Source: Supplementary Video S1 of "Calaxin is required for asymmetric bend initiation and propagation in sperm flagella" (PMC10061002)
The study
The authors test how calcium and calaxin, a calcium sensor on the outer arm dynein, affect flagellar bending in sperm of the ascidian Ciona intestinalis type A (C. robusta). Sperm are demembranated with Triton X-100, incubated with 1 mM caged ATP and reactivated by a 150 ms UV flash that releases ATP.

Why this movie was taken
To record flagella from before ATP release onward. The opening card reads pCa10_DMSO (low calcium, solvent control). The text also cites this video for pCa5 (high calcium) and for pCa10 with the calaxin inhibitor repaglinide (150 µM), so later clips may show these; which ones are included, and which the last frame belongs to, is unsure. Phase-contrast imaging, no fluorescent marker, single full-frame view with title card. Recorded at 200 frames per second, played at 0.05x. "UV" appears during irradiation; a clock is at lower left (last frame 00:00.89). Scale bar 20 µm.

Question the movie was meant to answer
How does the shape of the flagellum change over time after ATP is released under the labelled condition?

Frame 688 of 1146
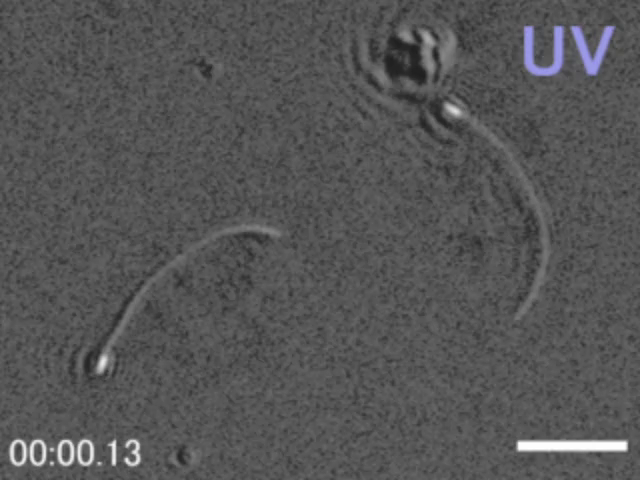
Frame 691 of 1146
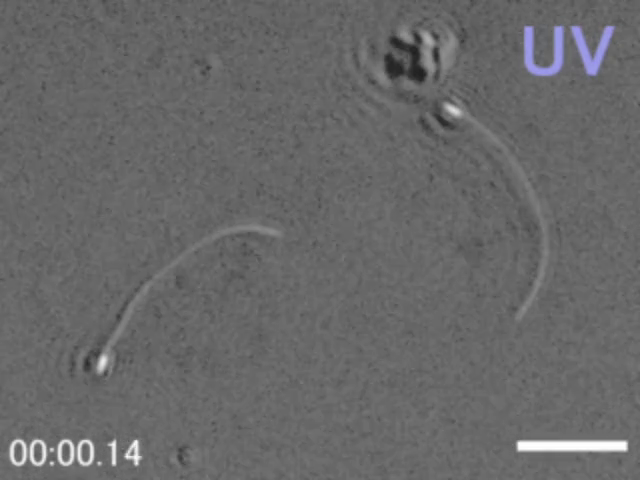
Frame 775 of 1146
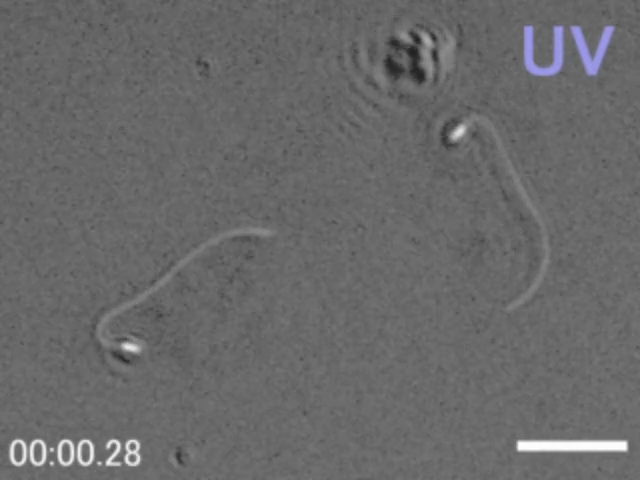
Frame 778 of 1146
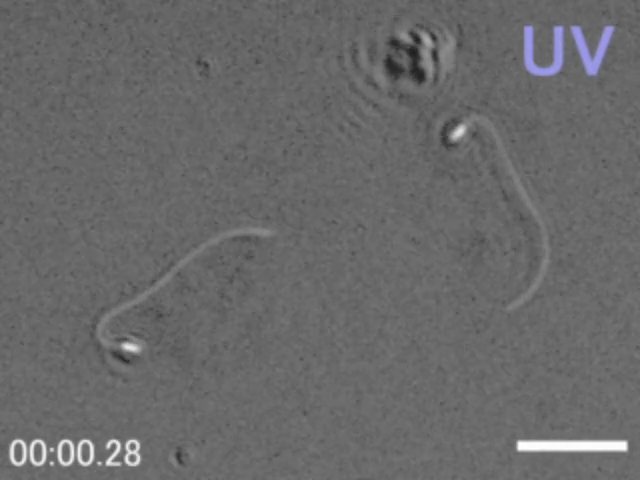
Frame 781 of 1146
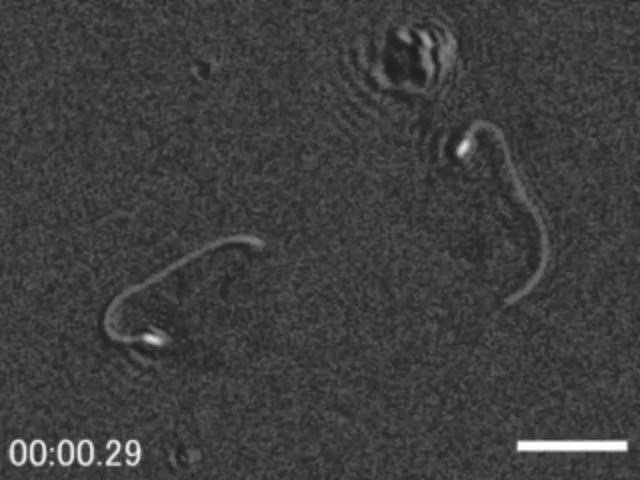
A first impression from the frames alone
A small reverse bend starts first at high calcium, then aborts. The notes record a reverse bend of only 20–25° at about 0.235 s in the lower cell, which faded as the large hook formed beside the head. At pCa10 the first bend opposite to the arc instead grew to about 80° and ran to the tip. Calcium may therefore end one dynein phase early and still allow it to start. That would make calcium an early switch-off signal, which differs from simply slowing sliding in one direction throughout. Later reverse bends of 50–90° do propagate, so the abort is specific to the start-up bend, perhaps because ATP is still rising then.

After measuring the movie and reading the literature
Small reverse bend is half of a pair
When ATP is released at high calcium, the small backward bend seen near the head of one sperm tail is real, but it appears in the same camera frame as an opposite bend beside the head and then moves along the tail, so the movie gives no sign that calcium cuts short a separate reverse stroke.

First, what could not be settled. The movies hold two traceable high-calcium control cells, and only one shows the named bend clearly. More cells, a calcium series or any marker of sliding are not available, and the supplementary figure images would not open. Mechanism is therefore inferred.

The observation is partly right. In the lower sperm a reverse bend near the head peaks at 30 degrees 93 ms after UV onset and falls to 11-16 degrees; raw frames 739-751 show it. The first low-calcium reverse bend does grow to 93 degrees.

'First' is not supported. The flagellum was compared with its resting shape in each 5 ms frame. In this cell the principal bend at the neck and the reverse bend beyond it cross the 4-SD level in the same frame, 73 ms. At 90 ms the head and the point at 12 um have each turned only 3 degrees, while the segment at 5 um has turned 16. A turned segment between two still ends has two opposite bends. Their similar size is geometry; the still ends are the evidence.

'Aborts' is not supported either. Relative to rest, the reverse angle stays at 30-34 degrees from 100 to 140 ms, and its peak moves from 8 to 23.5 um by 153 ms. It looks faded in part because it enters the resting arc. It was not followed to the tip.

One test was applied to all seven cells. When the neck first bends 10 degrees, six of seven have an opposite partner above rest noise: both high-calcium controls, the low-calcium control in mirror image, and three of four repaglinide cells. This count is softer than it looks. One of those cells is obstructed, one is not specific, and one high-calcium repaglinide cell has no clear partner. The head is still in only two of seven, both high-calcium controls; elsewhere drag from head turning is not separable. In the upper control cell the reverse partner crossed threshold up to two frames earlier, so a brief reverse lead there is not excluded.

The best reading, at 0.72, is that one direction of proximal sliding makes both bends. An early calcium switch-off of a reverse phase is not needed, though not ruled out.

The source paper reports principal-first starts in 81.9% of high-calcium cells. Its Figure 2B appears to use this cell, but the plots begin after the small bend peaks. Theory already expects paired bends around a sliding zone (PMC9592896). What remains is a small kinematic detail and a caution for scoring which bend comes first.

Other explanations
1. Calcium ends an R-sliding phase early (first reader). For: absolute R bend rises then halves; pCa10 R reaches 93 deg; in pCa5 cell B the R partner passed threshold one or two frames before the neck bend. Against: lower cell starts both in one frame; R lies distal to P, keeps 30-34 deg relative to rest and travels; sign-reversed pair at pCa10 control. Rests on one cell and one calcium step. 0.10.
2. Drag or elastic counter-bend from turning of head or segment. For: at pCa10 and with repaglinide the head had already turned 6-14 deg when the pair was seen, so there it cannot be separated. Against as the start at pCa5: head 2-3 deg. 0.10 as sole cause.
3. Cell is one of the minority of pCa5 cells starting with R (18.1% by the paper's count). Against: neck is P from the first detectable frame, and the paper's Fig. 2B shows what appears to be this cell as P-first. 0.06.
4. Tracing, ring or UV-brightness artefact. Against: raw frames show it, baseline SD 0.8-1.8 deg, brightness step is over 70 ms earlier. 0.02.

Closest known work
Nearest opened: PMC10061002 (source, whole text). Same cell and experiment, P-first at pCa5 and R-first at pCa10. Left as new: the partner bend at start-up, its same-frame onset and its tipward movement in one cell, and weaker or mirror cases.
PMC9592896 (passages opened): theory that force and curvature are not co-localised, with motor forces largest at the ends of a bend, and moment balanced at the base. Makes a pair of bends around one sliding zone expected; no start-up data or calcium.
PMC8217517 (passages opened): sliding at the sperm base coupled to head kinking in bovine sperm; cites the counterbend papers of Gadelha 2013 and Coy & Gadelha 2017, which I did not open. No ATP start-up.
PMC6249098 (passages opened): switching models; no start-up kinematics.
PMC4749303 (opened by word search, no match).
PMC11178939 (search opening only): zebrafish Calaxin and calcium-dependent waveform.
Goldstein 1979 and Tani & Kamimura 1998, cited by the source for sea-urchin start-up bends, were not found in the searches and could contain this.

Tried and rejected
First trace clipped the tip and cut across the hook at frame 779; replaced by a prior-guided trace. Absolute R angle alone rejected as the test of 'abort', since it depends on the resting arc. Correlation of P and R angles rejected as evidence, since both share the segment at 5 um. Fixed 5-12 and 12-20 um windows gave uneven onsets and missed the upper pCa5 cell's R bend, so one uniform largest-run test with a rest baseline was run on all cells. pCa5+repaglinide left cell is obstructed beyond about 18 um. Not done: later reverse bends (the reader's 50-90 deg), sensitivity of onsets to smoothing (only baseline noise was compared), other out-of-focus cells.

